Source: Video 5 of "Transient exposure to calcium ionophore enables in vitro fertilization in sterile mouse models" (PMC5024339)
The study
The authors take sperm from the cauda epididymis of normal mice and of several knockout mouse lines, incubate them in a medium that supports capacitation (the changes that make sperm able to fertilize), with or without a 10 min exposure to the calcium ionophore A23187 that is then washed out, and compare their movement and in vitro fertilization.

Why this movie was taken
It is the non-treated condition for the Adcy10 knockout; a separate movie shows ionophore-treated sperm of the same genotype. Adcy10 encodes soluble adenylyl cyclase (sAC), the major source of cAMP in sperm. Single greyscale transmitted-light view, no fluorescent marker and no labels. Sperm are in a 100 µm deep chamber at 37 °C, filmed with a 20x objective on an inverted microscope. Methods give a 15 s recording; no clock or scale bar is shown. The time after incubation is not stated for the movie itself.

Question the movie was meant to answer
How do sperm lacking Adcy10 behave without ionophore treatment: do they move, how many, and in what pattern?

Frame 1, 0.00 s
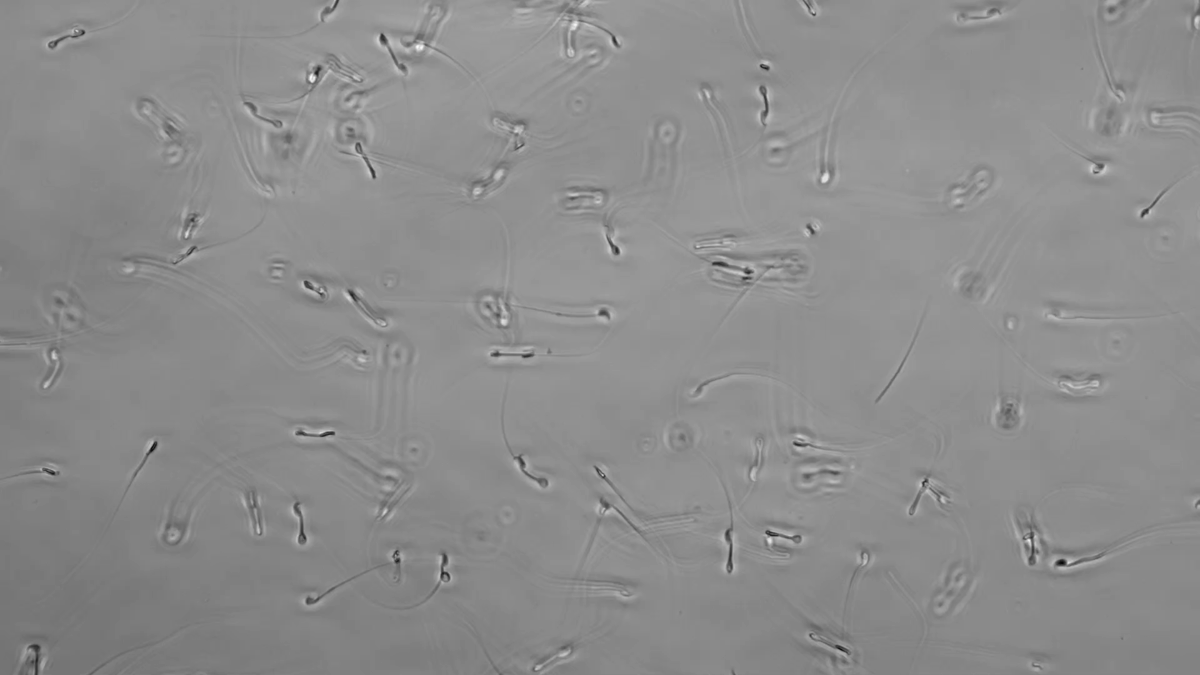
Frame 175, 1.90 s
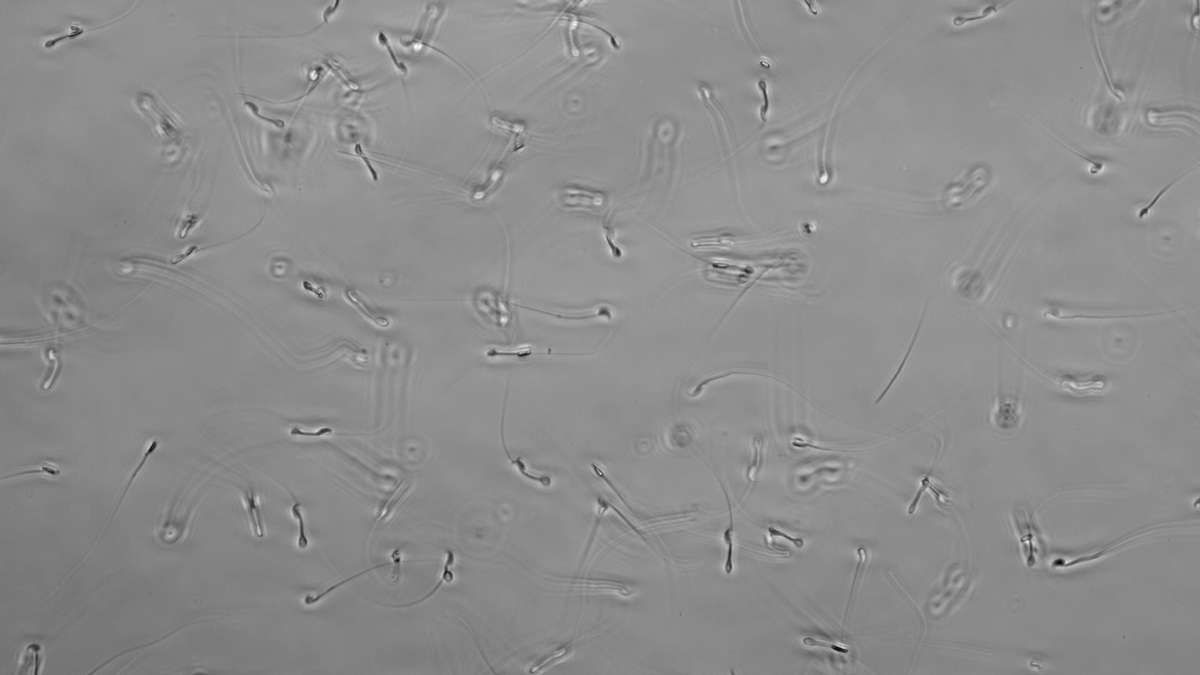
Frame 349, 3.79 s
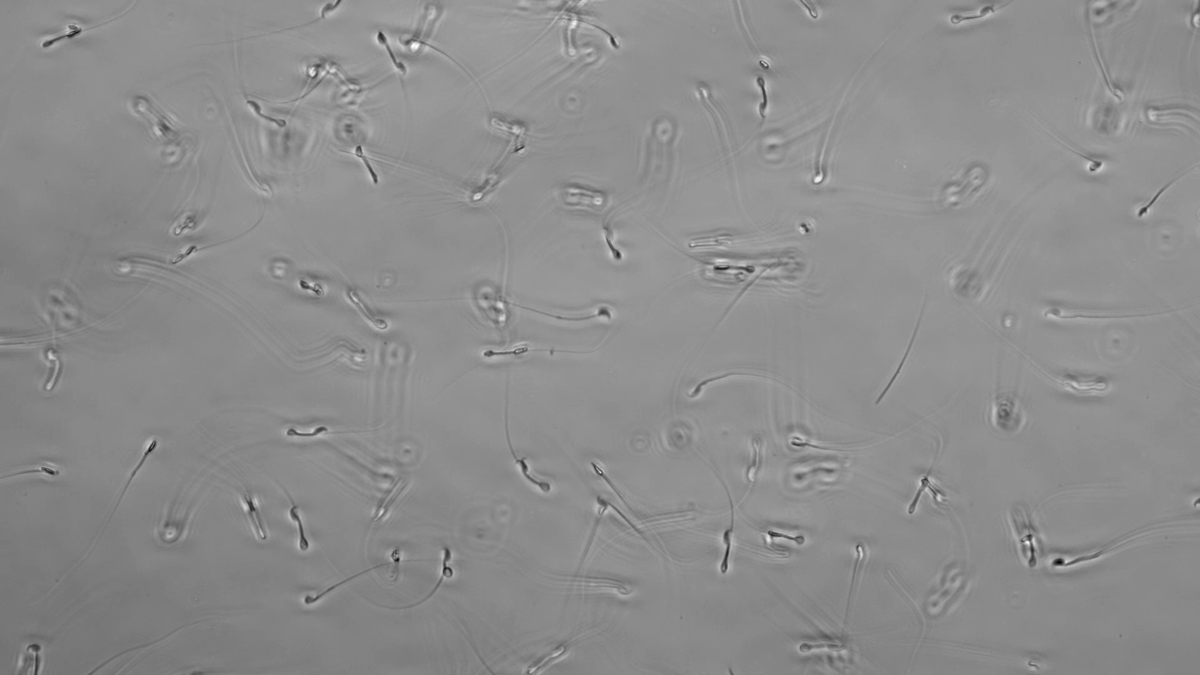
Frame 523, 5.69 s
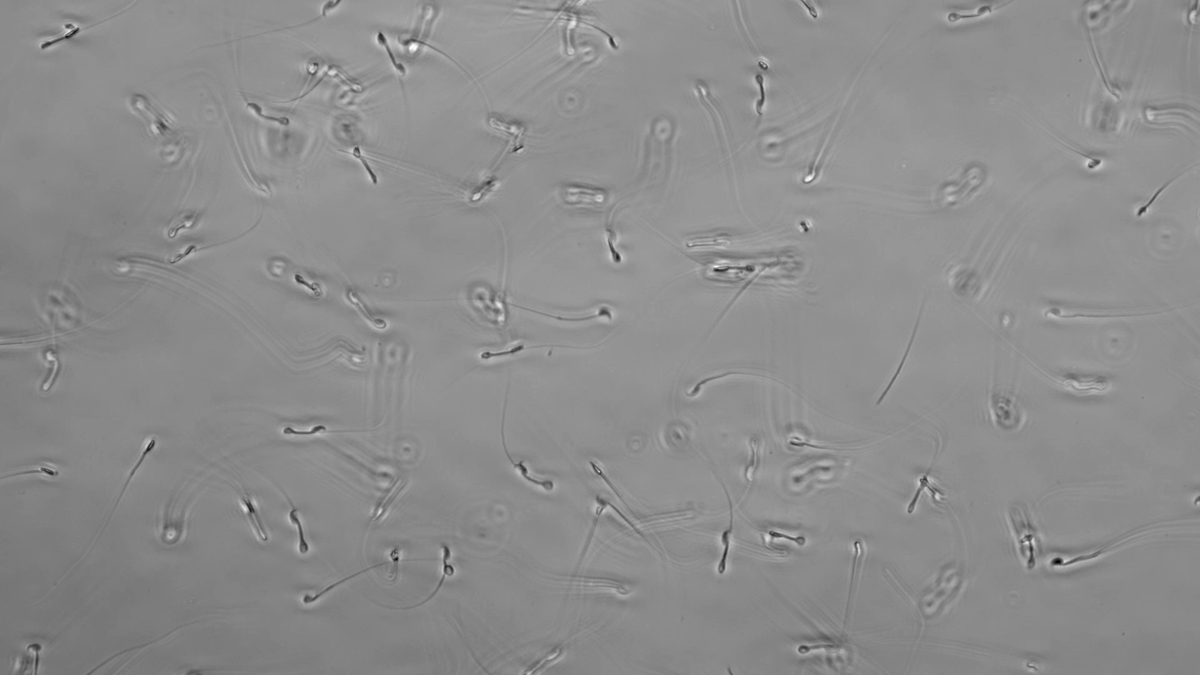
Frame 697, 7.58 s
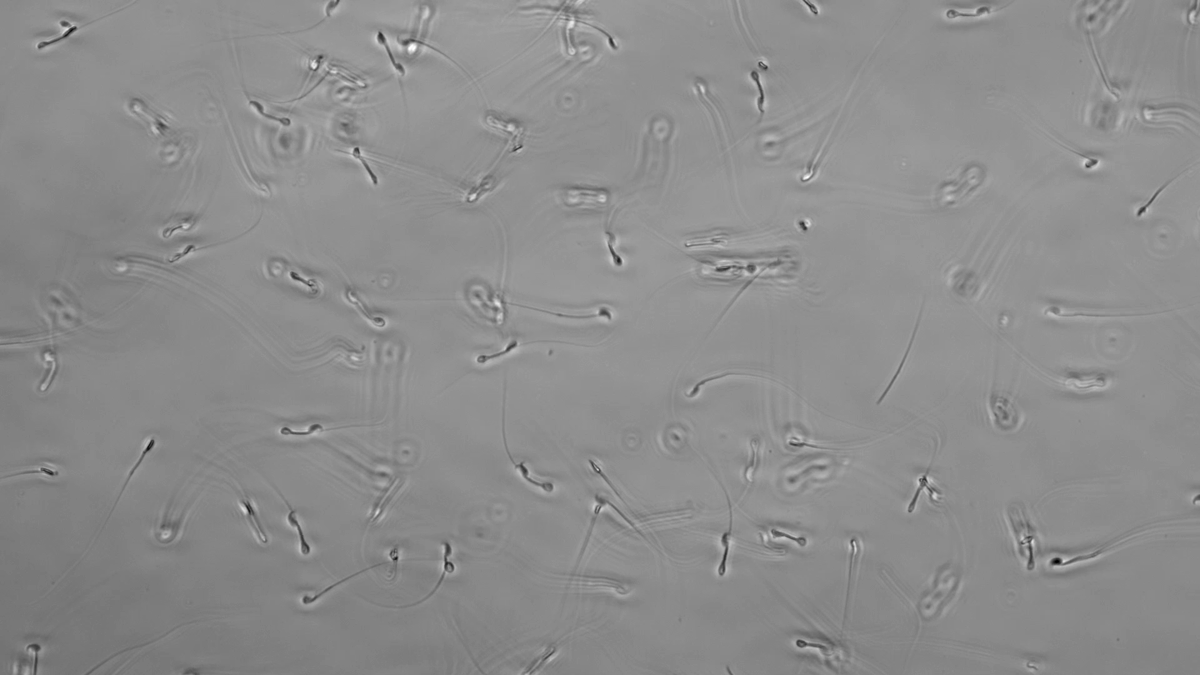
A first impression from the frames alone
Beating goes with the folded shape, stillness with the straight shape. In the played movie (notes), most vibrating cells are hairpin-folded and most in-focus straight cells are still. In the sheets I see no cell fold or unfold during the 15 s, so the two classes look stable on this time scale. One would expect a folded flagellum to be the damaged one, yet here it is usually the active one. Possible explanations: (a) beating cells fold because active bending stresses a weak midpiece-principal piece junction or a droplet-bearing region, so folding follows activity; (b) folding lifts the head off the glass and keeps the cell free to rock; (c) straight cells are mostly dead or stuck. If (a) holds, sAC loss may accompany a maturation or volume-regulation defect that makes a weakly beating tail collapse. The background does not mention this shape. Without a wild-type sample it cannot be assigned to the genotype.

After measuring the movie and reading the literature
Folded mutant sperm beat; straight ones mostly lie still
In one movie of sperm lacking the cAMP-making enzyme sAC, 26 of 32 scored cells with a hairpin-folded tail were vibrating against only 4 of 23 with a straight tail; why the two go together is untested.

Sperm lacking soluble adenylyl cyclase are known as nearly immotile cells that only vibrate. The first reader noticed that the vibrating ones in Movie 5 are mostly the folded ones. In this field that is right. The cause is untested: no cell was seen to fold, and there is no viability stain, osmotic test or wild-type movie.

I detected objects in the first frame, classed 32 as hairpin-folded and 23 as straight, and registered each against its own running average. Folded cells move by a median of 0.97 px, straight cells by 0.18 px. Above 0.4 px are 26 of 32 folded and 4 of 23 straight cells (p=5e-6). An imposed oscillation was recovered, and a sharp folded cell that is still reads low, so contrast does not explain it. Scoring was not blind. Six folded cells are still and four straight cells beat, so the rule is strong but not absolute.

Eight of nine still straight cells sampled are motionless along the tail too, while tails of four vibrating folded cells move. Hence a stuck head does not simply hide an equal beat. By eye, the folded part swings, and in some cells the midpiece also changes curvature.

Other movies do not establish a wider rule. Untreated Slo3-null sperm show a weak trend: 10 of 14 folded or bent cells move against 2 of 8 straight, p=0.07, and 9 of 14 against 3 of 8 later. Near-stationary ionophore-treated Adcy10-null cells show no stable association; it even reverses later in the stretch analysed. Many straight CatSper-null cells beat, so activity alone does not fold a tail. Swimmers in the treated Adcy10 movie often look folded, but I did not count them, and a droplet could imitate a fold.

I favour, at about 40%, folding as a companion or consequence of residual beating at a weak or swollen junction. The main rival is that straight still cells are dead or stuck. The tables show motility rising from 2% to 31% with ionophore, so some quiet cells can be activated, but their shape is not recorded.

The source text passages, Figure 3 and the supplement give motility percentages and nothing I found on tail shape. Later sAC papers report twitching and normal morphology. Hairpins are well known in other knockouts and after swelling. What remains new is only the per-cell link in untreated sAC-null sperm; the key 2004 paper could not be opened.

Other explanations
1. Straight still cells are mostly dead or stuck (about 35%, may add to the above). For: motionless along the tail in 8 of 9 sampled. Against: CASA motility of this genotype rises from 2% to 31% after ionophore, so some motionless or barely moving cells can be activated; but responders' shape and viability are unknown. Slow drift cannot tell stuck from inert.
2. Swelling, ageing or a cell subset gives both fold and residual beat (about 17%). For: hypotonic medium makes hairpins in normal sperm. No osmotic data here.
3. Folding merely frees the head so that an equal beat shows (about 5%). Against: tails of straight still cells are still too.
4. Artefact of contrast, focus or compression (about 3%): opposed by the controls of a check. Biased classing cannot be fully excluded, because scoring was not blind.

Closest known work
Nearest by phenotype: PMC11855772 (passages opened): sAC KO sperm 'barely twitching' in place; described as morphologically normal. Same: residual twitching. Differs: no tail shape per moving cell.
PMC10160483 (passages opened): sAC KO sperm immotile, only vibratory. Same and different as above.
Nearest by shape: PMC5095606 (passages opened): Slc22a14 KO hairpins at the midpiece/principal-piece boundary; swelling or accumulated physical stress proposed; cites SLO3-null hairpins. Differs: another gene; folding tied to reduced motility.
PMC9941515 (passages opened): Odf4 KO hairpins with droplets, still midpiece, motile principal piece. Same: hairpins can move. Differs: gene and moving part.
PMC10875271 (passages opened): Tmem225 KO hairpins arise in the epididymis, low motility.
Left as new: only the per-cell association of folding with residual beating in untreated sAC KO sperm. PMC365733 could not be opened; other early sAC-null papers were not checked and may describe angulation.

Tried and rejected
Raw intensity variation as motion score: contrast-dependent, replaced by registration. First drift script failed, rerun in a check. Contrast explanation rejected. 'Head stuck, tail beating' rejected for 8 of 9 sampled still straight cells. Movie 6 stationary cells: no stable association, reversed in the third window. Movie 3 trend weak. Idea that rescued Movie 6 swimmers are mainly folded: dropped from the claim because cells were not counted and a droplet could mimic a fold. Ambiguous, edge and heavily blurred objects left out; Movies 1, 2 and 4 not scored per cell.

